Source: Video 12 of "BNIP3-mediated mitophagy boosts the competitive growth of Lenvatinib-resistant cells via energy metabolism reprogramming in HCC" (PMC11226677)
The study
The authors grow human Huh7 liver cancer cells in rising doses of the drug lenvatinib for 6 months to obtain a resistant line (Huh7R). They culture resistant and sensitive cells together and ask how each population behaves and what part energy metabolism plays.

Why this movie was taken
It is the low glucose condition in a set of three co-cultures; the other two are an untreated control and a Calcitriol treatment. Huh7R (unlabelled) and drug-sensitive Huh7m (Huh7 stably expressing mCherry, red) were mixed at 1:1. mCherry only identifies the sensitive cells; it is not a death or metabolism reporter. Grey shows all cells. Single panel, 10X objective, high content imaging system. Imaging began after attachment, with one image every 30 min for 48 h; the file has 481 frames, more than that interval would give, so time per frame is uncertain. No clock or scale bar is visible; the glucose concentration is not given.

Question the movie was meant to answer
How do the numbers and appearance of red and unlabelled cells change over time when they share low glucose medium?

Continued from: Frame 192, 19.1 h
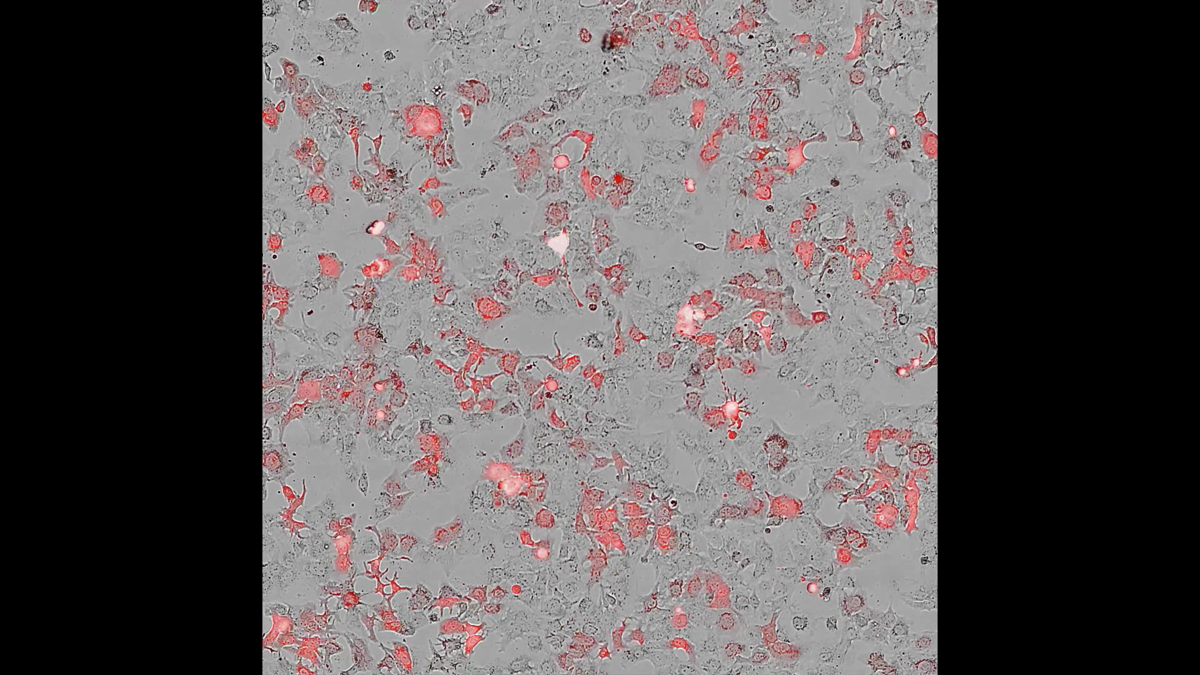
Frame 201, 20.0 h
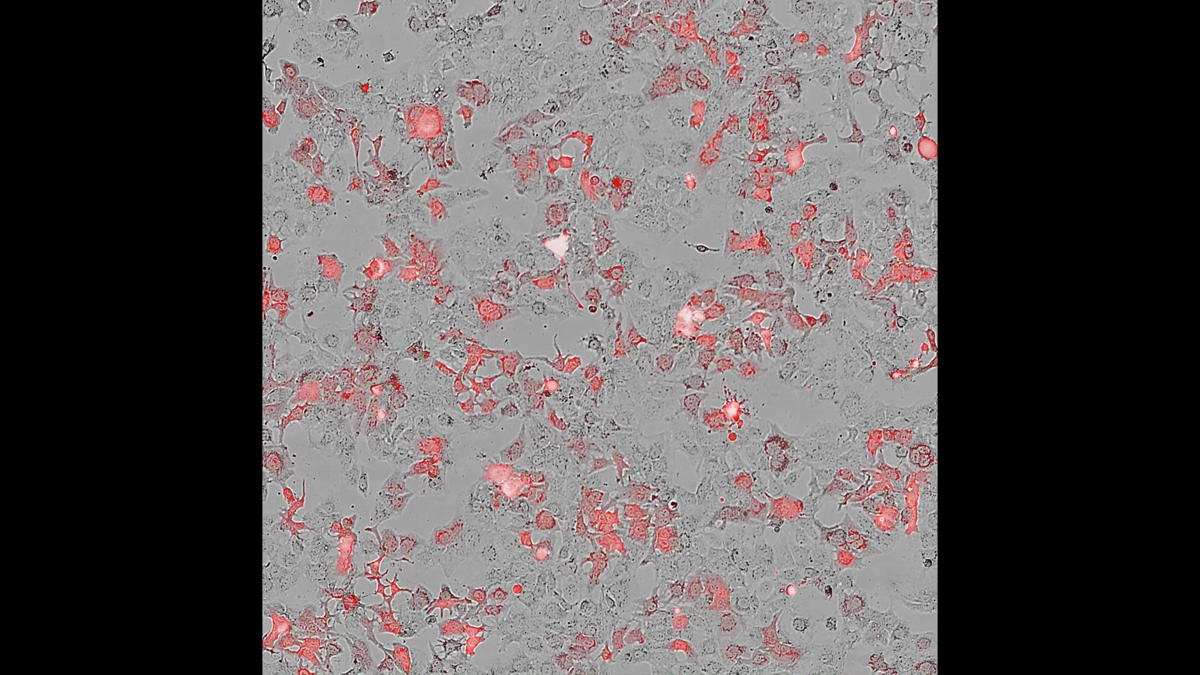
Detachment and re-adhesion occur side by side in Huh7m cells, so failing anchorage is not shared by the whole sensitive population. The dark-rimmed Huh7m blob at upper left, which I took to be dying, is abruptly gone by 19.6 h. It probably lost its last adhesions and floated off, which fits death but doesn't identify the cause. A dark mCherry-positive clump near the top disappears at the same step, while a bright sphere at lower right shifts sideways, so it too is barely anchored.

Meanwhile the round Huh7m cell beneath the arched cell above centre becomes two angular, touching bodies by 19.6 h, consistent with completed mitosis and re-spreading. A round cell in the left-hand island also turns angular, apparently regaining adhesion. At the far right edge, a Huh7m cell becomes a smooth ball, possibly entering mitosis.

The contracted cell right of centre keeps its retraction fibres without dividing. Huh7R sheets look unchanged, with no clear population shift.

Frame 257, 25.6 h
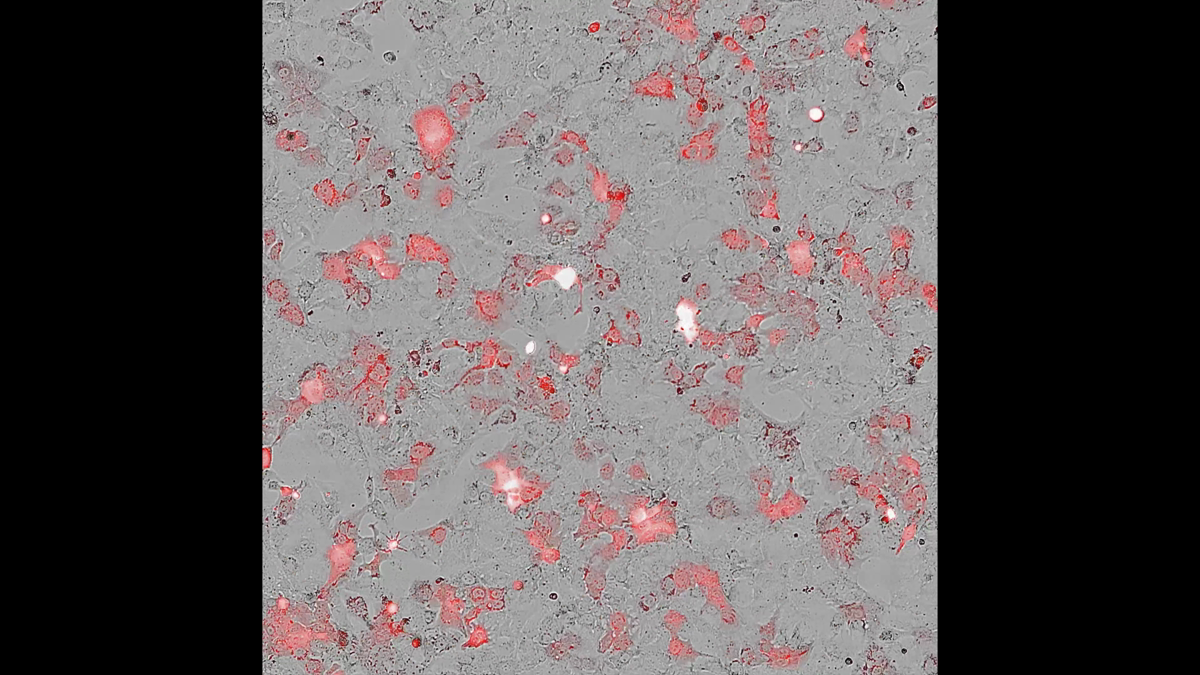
Both populations go from angular and partly retracted to broad and flat, but the switch is too abrupt and too widespread to be credited to ordinary spreading alone. It falls between two successive images at about 21.6 h: starlike Huh7m cells lose their arms, the lower-left network becomes wide patches, and Huh7R outlines fade into thin sheets. The mCherry footprints before and after overlap by only 0.34, against about 0.75 for ordinary neighbouring images and 0.41 for images 8 h apart, so an unrecorded gap or handling of the plate is likely. The untreated co-culture breaks in the same way at the same time, so this isn't a response to low glucose. The bright central Huh7m cell keeps its long process, so this is the same field.

The contracted cell right of centre becomes a compact ball by 20.6 h and is gone by 21.1 h, before the switch, probably detached. The round Huh7m cell beside the older debris is a granular clump by 22.8 h and doesn't re-spread, consistent with death. Mostly unlabelled cells close in on the open space below the central cell, so they can still extend and adhere. Two brilliant round bodies appear at 25.6 h, probably loose cells. Separate Huh7m patches fall from about 160 to 120 across the break, yet their covered area rises from 16% to 18% of the field, so flattening and merging explain more of this than loss.

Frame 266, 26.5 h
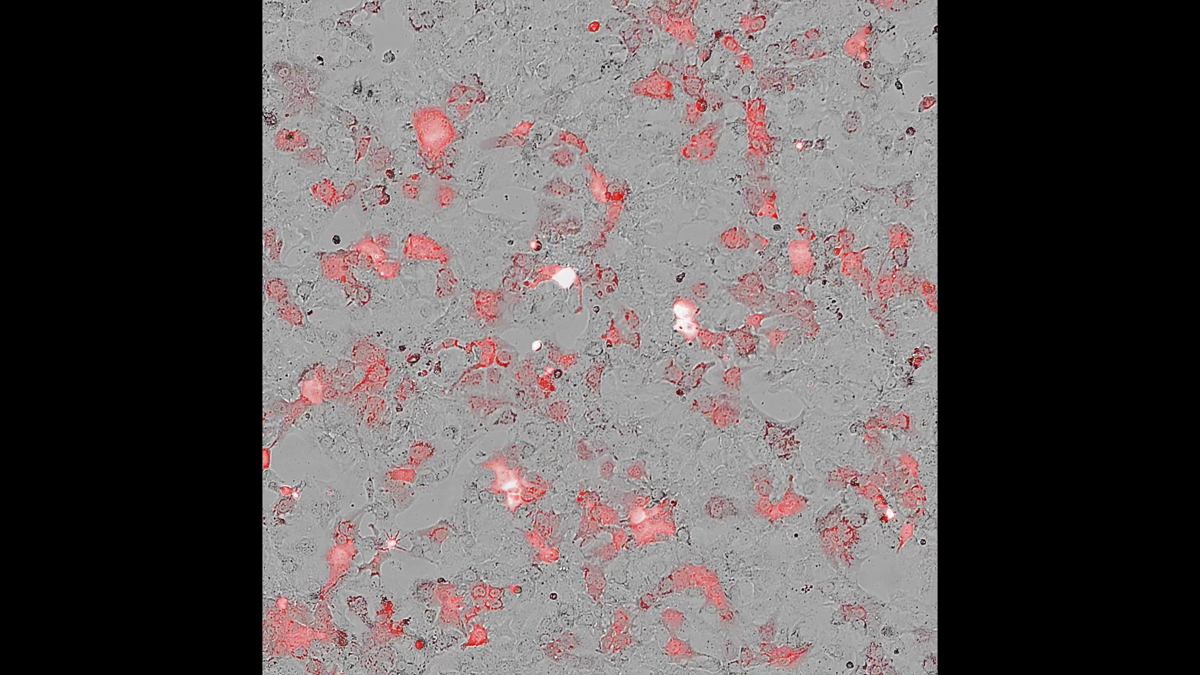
Loosely anchored cells turn over while the attached layer of both lineages mostly holds, so there is no sign of a general energy collapse. The two brilliant round bodies from 25.6 h now behave as the loose cells I suspected: the upper-right one is gone by 26.2 h, and the one below the bright central Huh7m cell shifts sideways. A smaller round Huh7m body above that cell also moves, too far in one step for crawling, so medium flow probably carried it. New dark, round unlabelled bodies appear at upper left and left of centre; they may be dying or detached Huh7R cells, but their origin wasn't seen.

Among attached cells, the Huh7m spindle beside the large bright cell at upper left gathers into a denser, brighter body while keeping its tail, probably by contraction. The brilliant Huh7m cell right of centre looks more distinctly two-lobed, possibly dividing, though its saturated signal hides any cleavage. Neither lineage shows a clear net loss; floating cells leaving the field can't establish a death rate.

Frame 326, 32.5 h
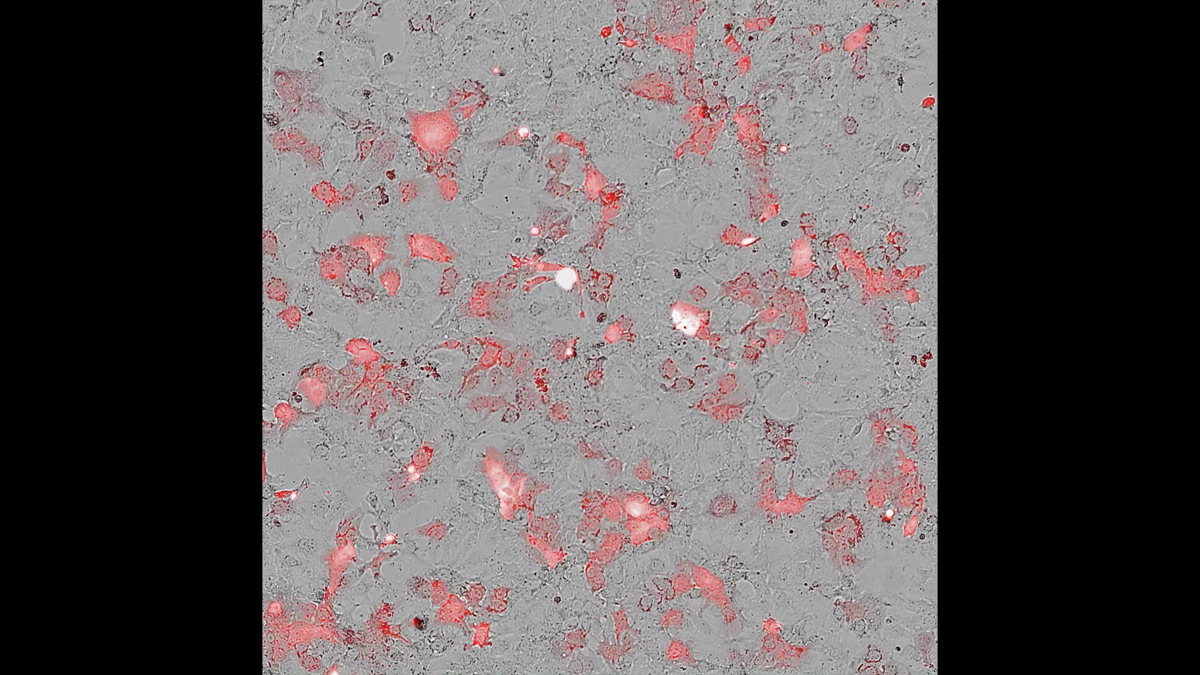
Attached unlabelled cells, probably Huh7R, keep spreading, while a minority of Huh7m cells contract without recovering; the sensitive population as a whole still holds its ground, its mCherry-covered area edging up from about 18% to 19% of the field. The open space below the bright central Huh7m cell has closed beneath a thin, mostly unlabelled layer, and the gap right of centre has narrowed. Such spreading needs actin protrusion and new adhesions, so these cells still have usable energy.

The Huh7m spindle at upper left collapses into a small, brilliant ball by 27.5 h and stays undivided for five hours, probably dying. In the Huh7m pair at lower left, one cell shrinks to a crescent by 28.5 h, then to compact bright lobes that don't re-spread; the granular Huh7m clump left of centre is beaded by 29.5 h, suggesting fragmentation. The brilliant two-lobed cell has not separated, weakening my suggestion of division.

Most Huh7m islands persist, and one cell atop the left-hand island thickens by 32.5 h, perhaps entering mitosis. Selective loss, or glucose shortage as its cause, remains unproven.

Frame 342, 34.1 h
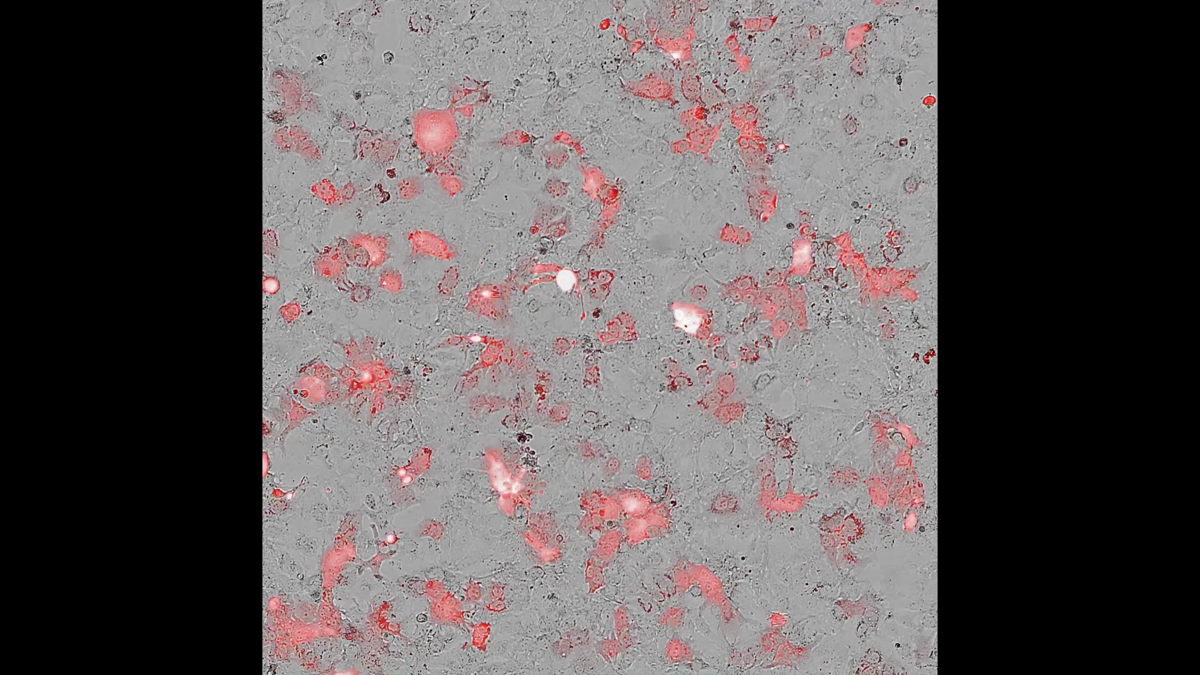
Huh7m cells are still completing division at this late stage, while the poorly anchored ones are shed. The cell atop the left-hand island, which I suspected was entering mitosis, becomes a smooth, bright body by 32.8 h and has flattened into broad, jagged lobes by 33.3 h. This fits mitotic exit and re-adhesion, though no cleavage was caught. A compact Huh7m cell below the bright central one also brightens, then spreads into what look like two granular cells by 33.3 h. A round cell at the island's lower edge regains processes. At the far left a flat Huh7m cell balls up by 33.3 h, and one right of centre thickens; both fates are open.

The undivided ball from the upper-left spindle is gone by 34.1 h, as are several other small, brilliant bodies, probably detached dying cells or fragments. Dark unlabelled granules appear abruptly beside the large lower-left Huh7m cell, possibly drifting remains of a Huh7R cell. The thin unlabelled layer holds, with no clear population shift.

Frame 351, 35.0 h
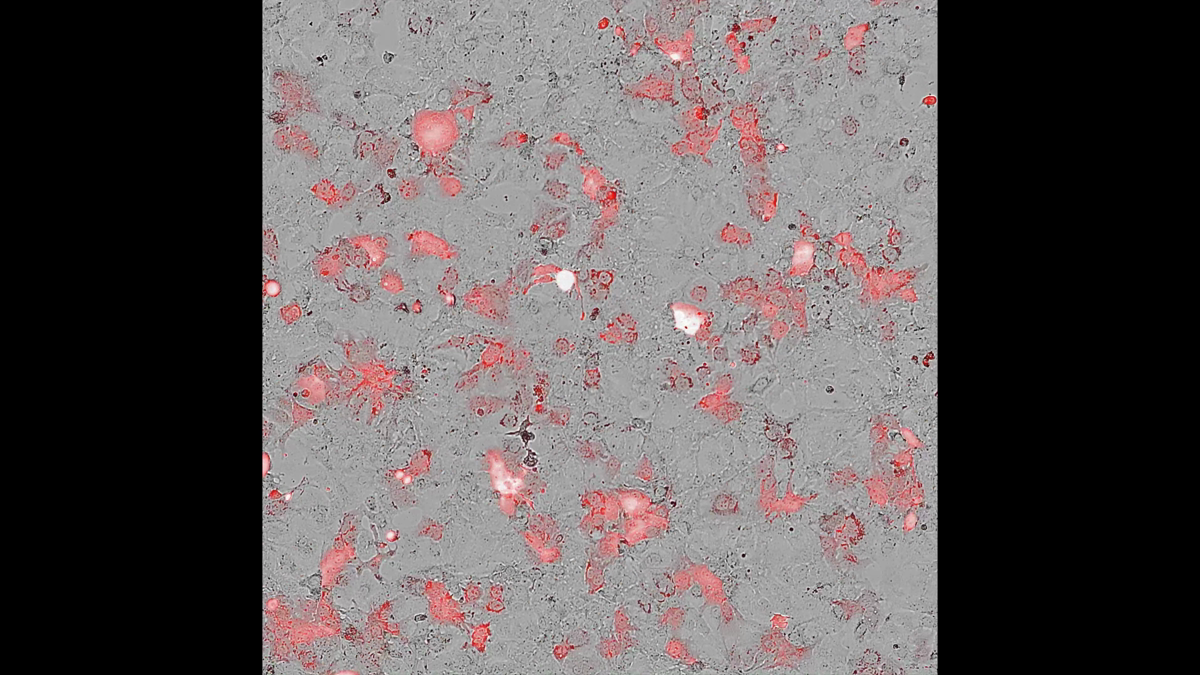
Both lineages are still remodelling their anchorage, and one unlabelled body I took for remains now looks like an attached cell. The dark granules beside the large lower-left Huh7m cell become a compact body with several pointed processes at 34.6 h, with a rounder dark body just below. I called these drifting Huh7R remains at 34.1 h, but processes suggest at least one attached cell, either settling and protruding or contracting and leaving arms behind; its darkness leaves its health doubtful.

Among Huh7m cells, a dark, compact one near the lower-left island flattens into a thin granular body, and a small one left of the lower-centre cluster turns from rounded to triangular, both consistent with actin-driven re-spreading. In the right-hand island, another draws in to a rounder shape. The far-left ball stays undivided. Small brilliant bodies lying on Huh7m cells at left and left of centre vanish, supporting shedding of loose cells or fragments. Neither lineage shows a clear net loss.

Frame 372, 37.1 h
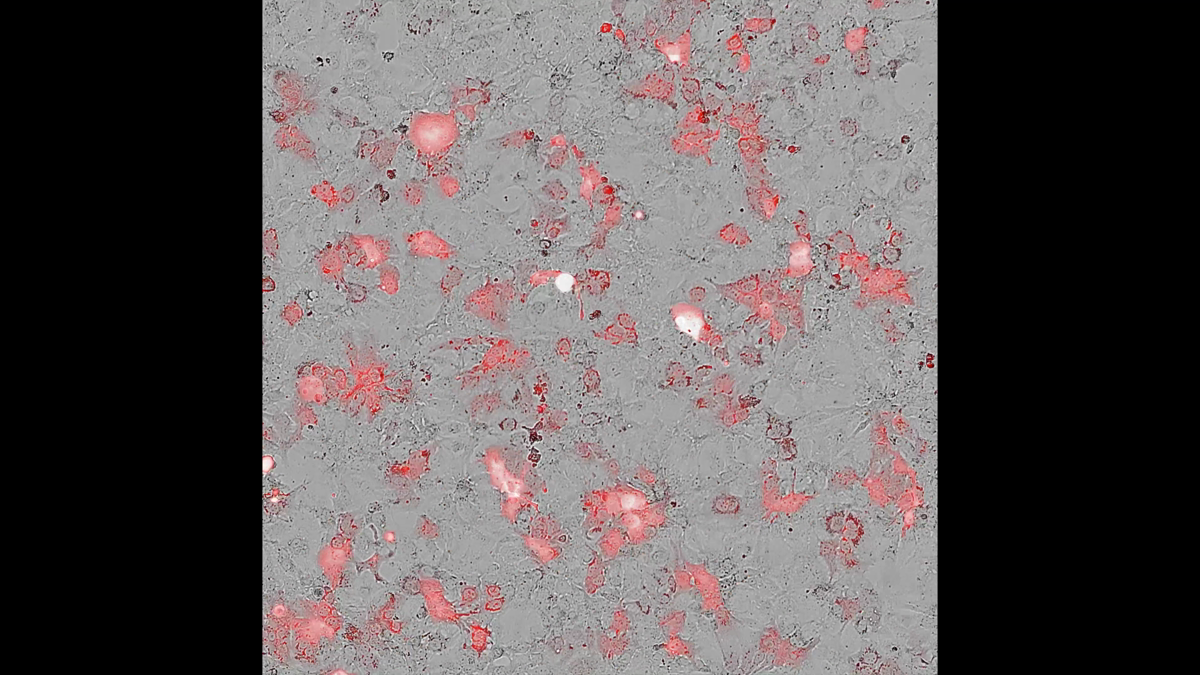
Loosely held Huh7m cells keep being shed while attached ones remodel, and the dark unlabelled cell beside the large lower-left Huh7m cell neither spreads nor lets go. Its compact body and curved arms persist through 37.1 h, so it stays anchored, but about two hours without flattening fit contraction better than the settling I allowed at 35.0 h.

The far-left Huh7m ball, undivided since 33.3 h, is gone by 37.1 h, with a smaller, darker body in its place; it probably detached or collapsed, which argues against successful mitosis. Other bright bodies appear on Huh7m cells and vanish within an hour, as loose cells would.

The tall, bright Huh7m cell at right acquires a waist by 37.1 h, possibly cytokinesis, though separation isn't visible. A compact Huh7m patch right of centre thins, consistent with spreading. The thin unlabelled layer holds, and neither lineage shows a clear net loss.

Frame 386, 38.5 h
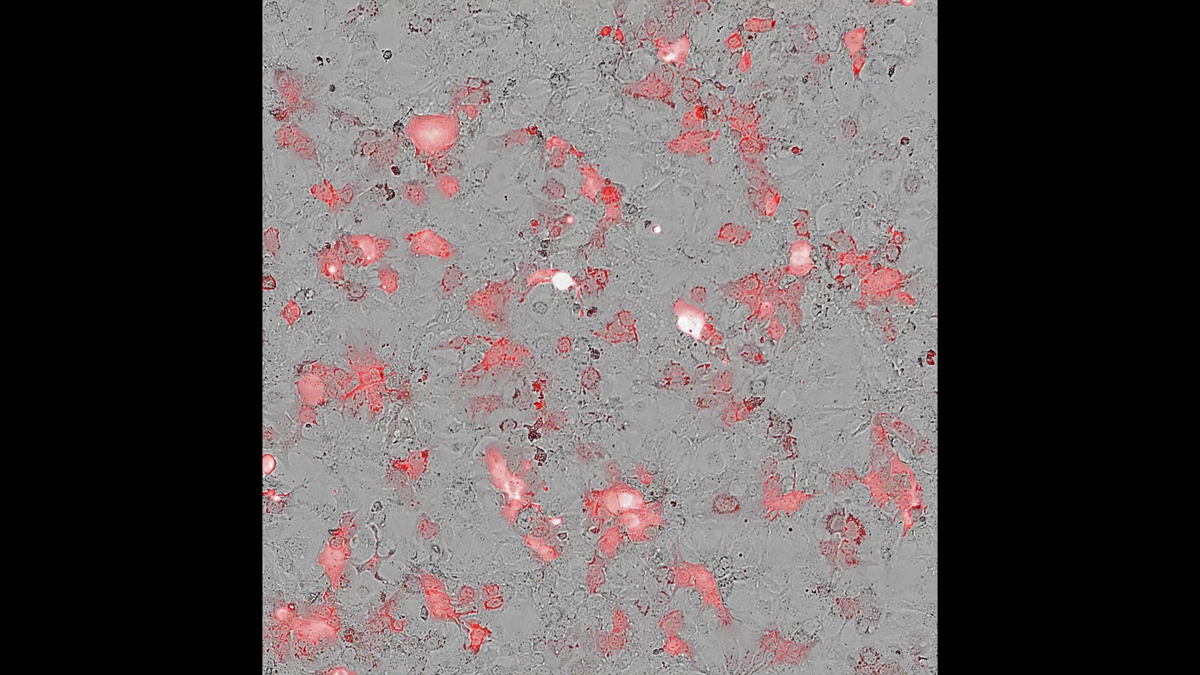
Adhesion is still being remodelled in both lineages, and no division is clearly completed. In the right-hand island, a flat, jagged Huh7m cell draws in to a rounder, better-defined body by 38.3 h, which could be mitotic entry or contraction. At upper right, a rounded Huh7m cell and the granular one below it become two angular bodies meeting end to end, probably by re-spreading and contraction respectively. The tall, bright Huh7m cell at right keeps its waist without separating, so cytokinesis is stalled or was misread.

Loose Huh7m bodies keep arriving and leaving: one beside the lower-left cells is gone by 38.3 h, and others appear on the left island and lower centre. A dark unlabelled clump appears below the bright central cell at 37.6 h, perhaps Huh7R remains, while the flat unlabelled cell beside it stays attached. The dark lower-left cell keeps its curved arms without flattening. Neither lineage shows a clear net loss.

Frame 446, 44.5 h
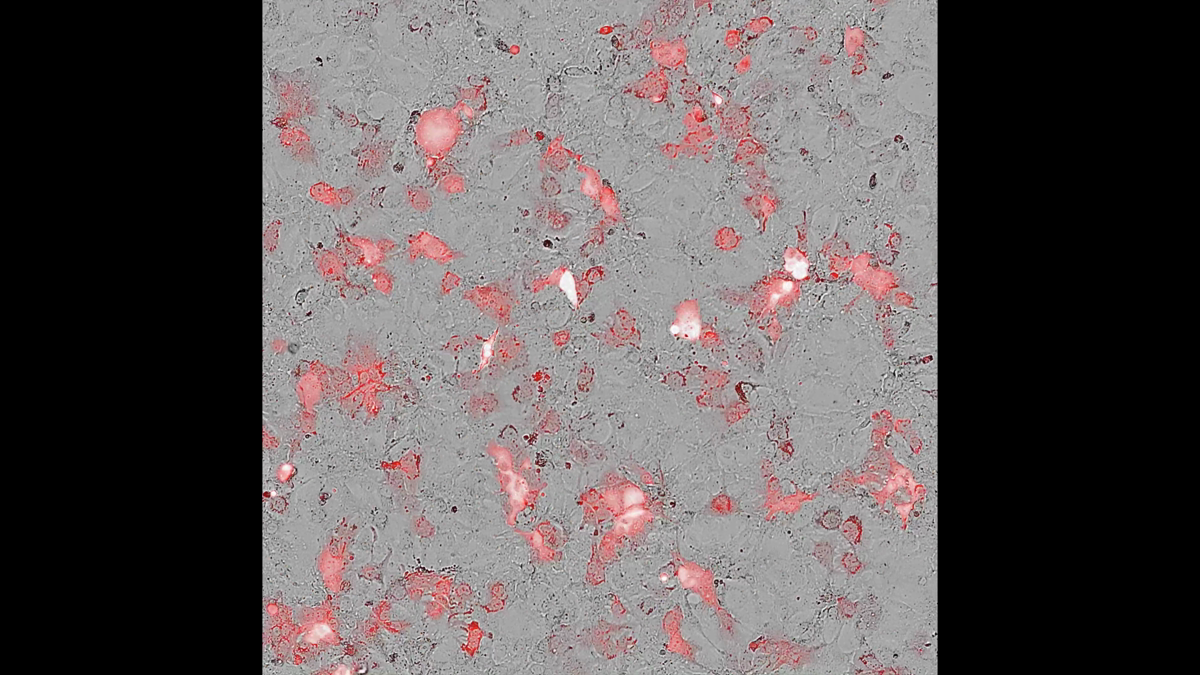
Some Huh7m cells still round up and re-spread even now, while others contract without recovering, so the sensitive population is splitting by fate rather than failing as a whole; its covered area holds at about 19% of the field. The elongated Huh7m body left of the lower-centre cluster has a brilliant, thick end from 39.6 h and by 41.5 h is spread into adjoining lobes, consistent with mitosis and re-adhesion. A Huh7m cell at upper right balls up by 41.5 h and has flattened again by 43.5 h, though two daughters aren't clear.

The waisted Huh7m cell at right turns angular, then shrinks by 42.5 h into brilliant lobes that persist, so contraction or blebbing, perhaps dying, fits better than the cytokinesis I suggested. Its lower neighbour also draws inward, and a flat Huh7m cell left of centre narrows to a bright spindle by 42.1 h that lasts to 44.5 h.

The dark, armed unlabelled cell at lower left is lost by 42.6 h, after an mCherry-bearing clump appears over it at about 40.6 h; detachment is likely. The surrounding unlabelled sheet holds, but selective Huh7m loss remains unproven.

